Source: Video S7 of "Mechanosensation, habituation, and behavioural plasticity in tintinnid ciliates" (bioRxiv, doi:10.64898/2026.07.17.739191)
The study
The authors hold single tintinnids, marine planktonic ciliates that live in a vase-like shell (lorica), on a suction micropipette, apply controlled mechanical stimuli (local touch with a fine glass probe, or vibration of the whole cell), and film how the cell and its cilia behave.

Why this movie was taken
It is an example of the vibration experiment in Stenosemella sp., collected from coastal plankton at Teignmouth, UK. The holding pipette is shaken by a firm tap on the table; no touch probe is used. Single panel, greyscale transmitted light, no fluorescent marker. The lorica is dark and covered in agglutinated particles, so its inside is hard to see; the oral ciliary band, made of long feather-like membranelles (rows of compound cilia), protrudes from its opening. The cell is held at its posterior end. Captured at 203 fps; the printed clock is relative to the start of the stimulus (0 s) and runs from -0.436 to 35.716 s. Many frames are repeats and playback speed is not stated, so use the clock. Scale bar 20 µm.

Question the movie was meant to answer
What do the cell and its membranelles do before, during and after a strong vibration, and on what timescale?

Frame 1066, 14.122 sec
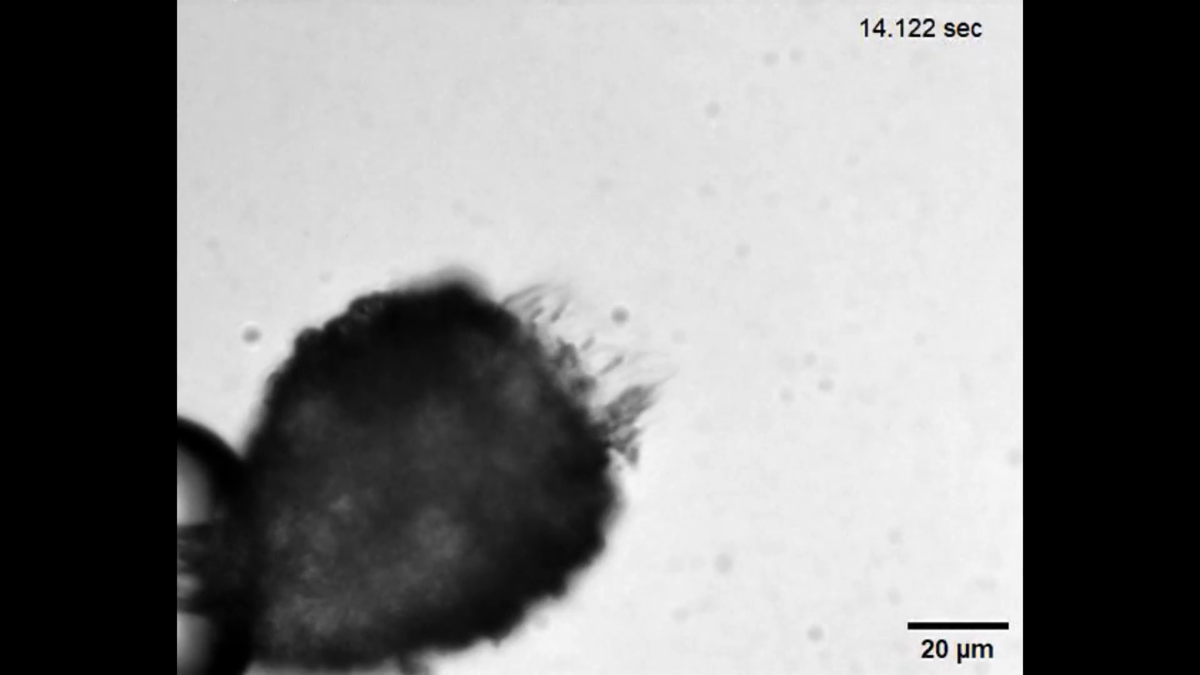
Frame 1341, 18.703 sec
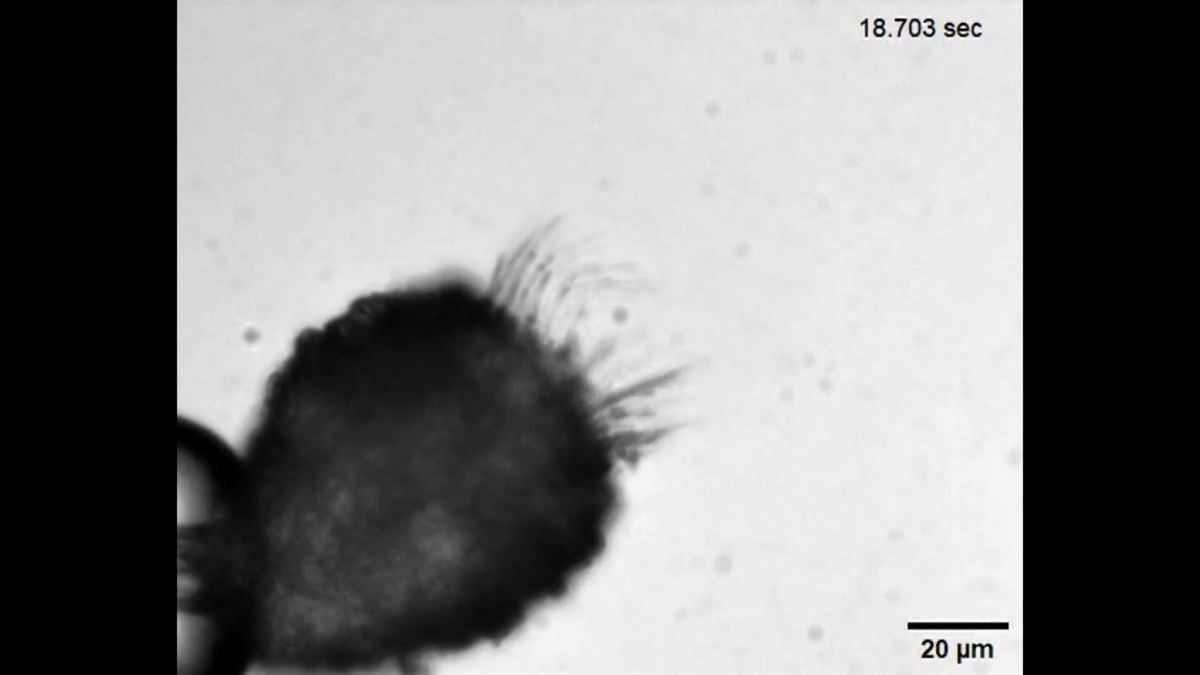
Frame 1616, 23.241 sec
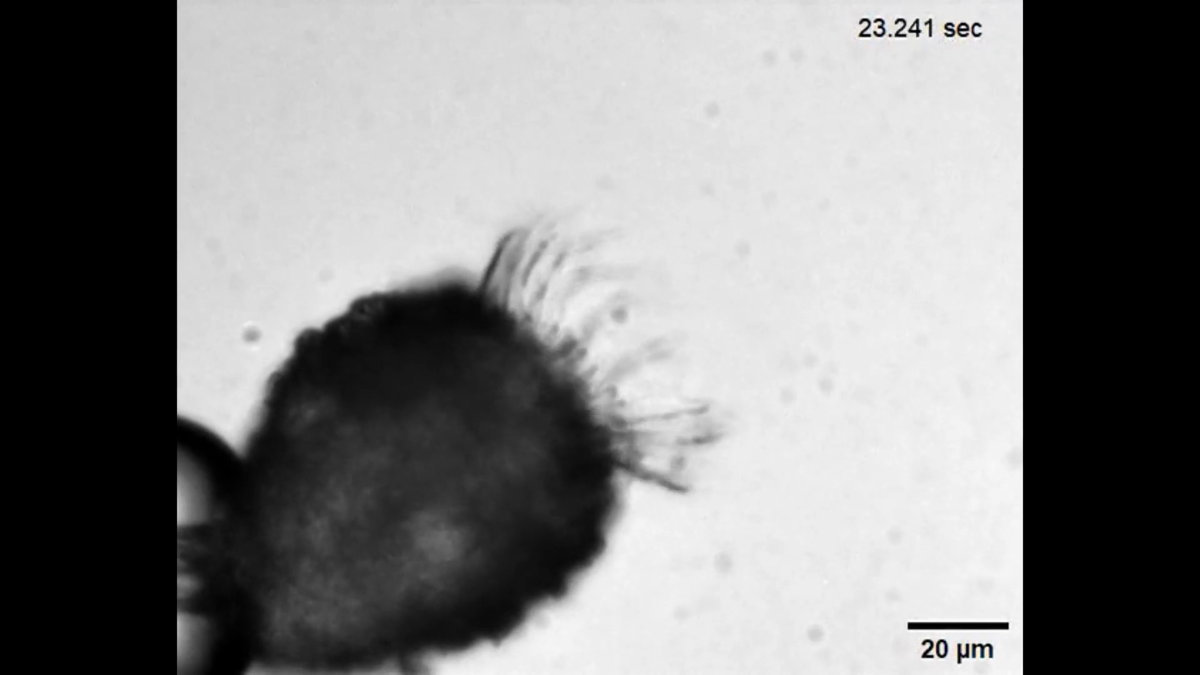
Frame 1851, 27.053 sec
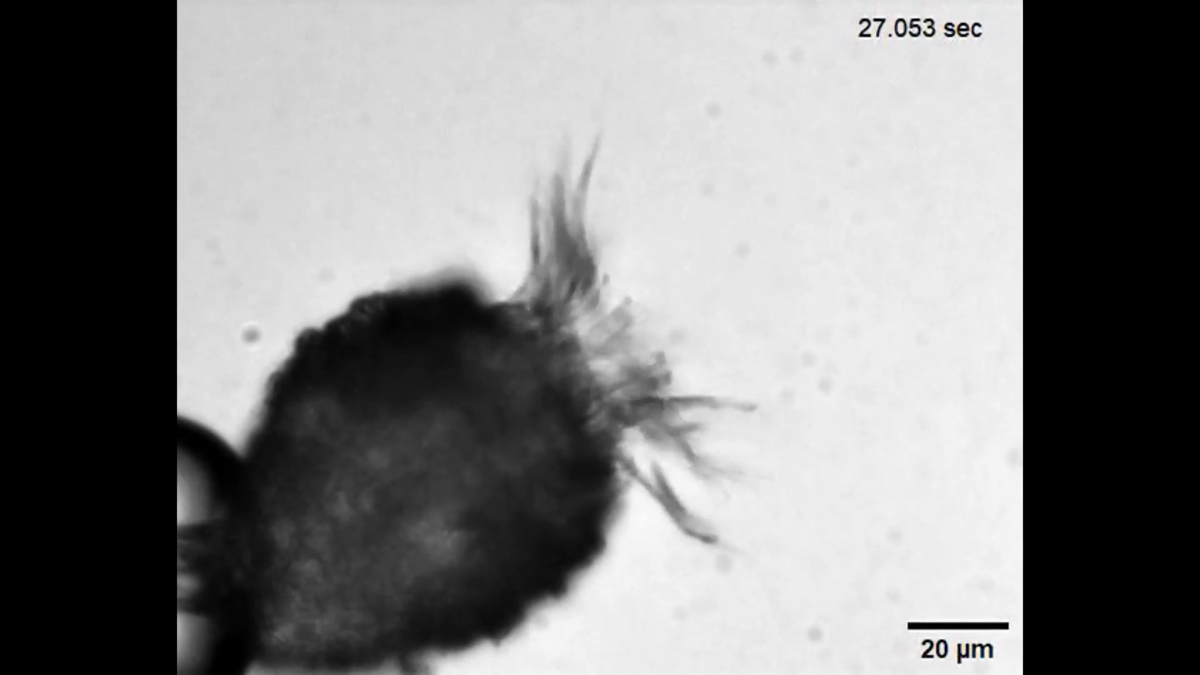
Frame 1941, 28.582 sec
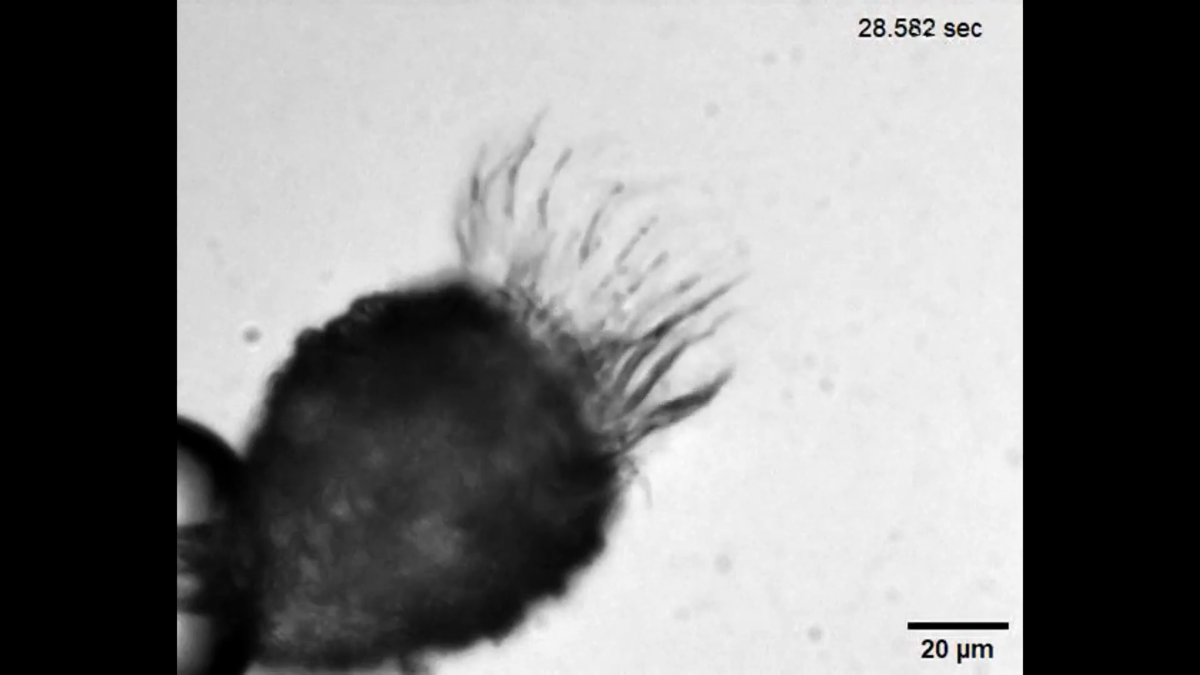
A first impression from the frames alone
Beating restarts by rising stroke rate, from isolated strokes to waves to continuous motion. Local strokes about a second apart (12.5-13.9 s) are followed by solitary waves seconds apart (17-23 s), then strokes about 0.7 s apart (24.8-26.1 s), then no clear pauses after about 26.5 s. The trend is not strictly monotonic, because the early local strokes are closer together than the later full-band waves. That suggests two separate things recover: local stroke initiation and the ability to recruit neighbours across the band. A gradual fall in ciliary calcium or a slowly repolarising membrane could do this, but neither is measured.

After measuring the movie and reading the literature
A few slow ciliary waves before beating restarts
In one filmed recovery, a tintinnid shaken into its shell put its cilia back out but held them nearly still for much of ten seconds, with seven separate movements, three of them slow waves along the ciliary ring, before continuous beating returned within about a second.

Three tests could not be run: a full-rate stroke count, weak against strong taps, and a repeat in another Stenosemella movie. All that follows is one contraction of one cell.

When shaken, the cell pulls into its shell. The first reader proposed that its ring of membranelles restarts by a rising stroke rate. The separate events are real. Image change is at noise level while closed and about twenty times higher in full beating. From 14 to 16 s protruding blades are essentially frozen; all frame pairs at 23-24 s are quiet and none is after 27 s. Seven larger movements start between 17.3 and 25.95 s. Undersampling of a 31 Hz beat cannot explain this, because clock steps are irregular by about a full cycle.

The rising rate is not supported. Intervals lengthen to about 3 s before two of 0.6 s, and continuous motion then appears within about a second. Stroke events last about 0.2-0.7 s locally, against about 0.03 s in normal beating, but do not shorten evenly.

Three of seven events cross the visible band as slow waves, mostly 57-79 um/s in projection; one estimate is 154. A fourth travels but merges with continuous motion. The other three have no direction, near-simultaneous starts, or faster mixed spread. The same test finds no such order in 167 overlapping windows of continuous beating or 29 quiet ones. Only two of the three waves have stillness on both sides.

Slipping off the rim may explain the movements at 12.5-14 s, which leave blades in new positions. Later, middle and lower blades swing out and return, so these are strokes; the uppermost blades return poorly, which counts against extending this to the whole band. Continuous beating begins as blades extend from about 17 to 25 um, so internal recovery and mechanical release cannot be separated.

Schmidingerella (Video S6) shows no such waves: 0 of 1. Its beating also starts within about half a second.

The authors describe arrest and slow recovery. Figures 6, 7 and S8 do not show the restart in time. Figure S7A shows sparse streaks and then a sharp onset in 3 of 3 contractions, uncommented. The nearest paper opened, on regenerating Stentor, already has incomplete waves before coordination, over hours. What remains is slow waves in an intact band recovering over seconds.

That initiation, stroke speed and recruitment recover separately is inferred; calcium, voltage and coupling are untested. Full-rate counts in all three recorded contractions would decide repeatability.

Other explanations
1. Blades slipping free of the rim. FOR: the 12.5-14 s movements leave blades moved or more extended (upper band exposure +90%, correlation 0.78), and poor return of the uppermost band later. AGAINST after 17 s: free-standing lower and middle blades swing and return. About 0.5 for the early movements, 0.15 for the later ones.
2. Smoothly rising stroke rate (first reader). FOR: 0.6 s intervals just before continuous beating. AGAINST: intervals first lengthen to about 3 s; 23-24 s is wholly quiet. About 0.15.
3. Abrupt onset with nothing before. AGAINST: seven events before it. Below 0.05 in pure form; abruptness itself is seen.
4. Aliasing or repeated frames. AGAINST: irregular clock steps, no repeated clock values after the title, sharp blades. Below 0.03.
5. Mechanical release as the collar clears the rim triggers the final onset. FOR: they coincide at 26-27 s. Not separable; about 0.4 as a contributor.
6. Recruitment by mechanical or hydrodynamic coupling between blades instead of a cell signal. Not tested; open.

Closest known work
Nearest opened: PMC7017328 (passages), regenerating Stentor membranellar band. Same: a ciliate membranelle band shows incomplete waves before sustained circular metachronal waves, with a sharp transition to faster flow. Differs: regrowth over hours, and wave speed 0.57-0.58 mm/s at 16-21 Hz. Left as new: in an intact band recovering over seconds, three slow waves (mostly 57-79 um/s, projected) before a fast onset. Incomplete waves preceding coordination are therefore not new as a kind.
PMC5531833, PMC7017327 (not opened, abstracts): coordinated ciliary arrests under neurons.
PMC13245902 (not opened, abstract): coral larva contraction with ciliary arrest.
PMC7384128 (not opened, abstract): tintinnid oral ultrastructure. No tintinnid restart study was returned; only open-access titles and abstracts were searched, so older tintinnid or Stentor literature may hold one.

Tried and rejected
- Aliasing and duplicates: rejected.
- Robustness of wave direction over three thresholds and peak timing, with continuous and quiet controls: held for 3 of 7 events plus the 26.0 s one; failed for 19.7 and 25.5 s, mixed for 24.8 s. Peak timing for 21.6 s is weaker (-0.70), as expected if out and return strokes mix.
- Normal Stenosemella wave speed from Video S2: sign and value inconsistent (coherence 0.36-0.64); no control speed claimed.
- Fixed-threshold event detection splits small or overlapping events; starts were read from it together with the kymograph.
- First Video S6 alignment failed; replaced by local best match.
- Earlier draft wording that isolated waves were general, with stillness between them: narrowed to 2 of 3.

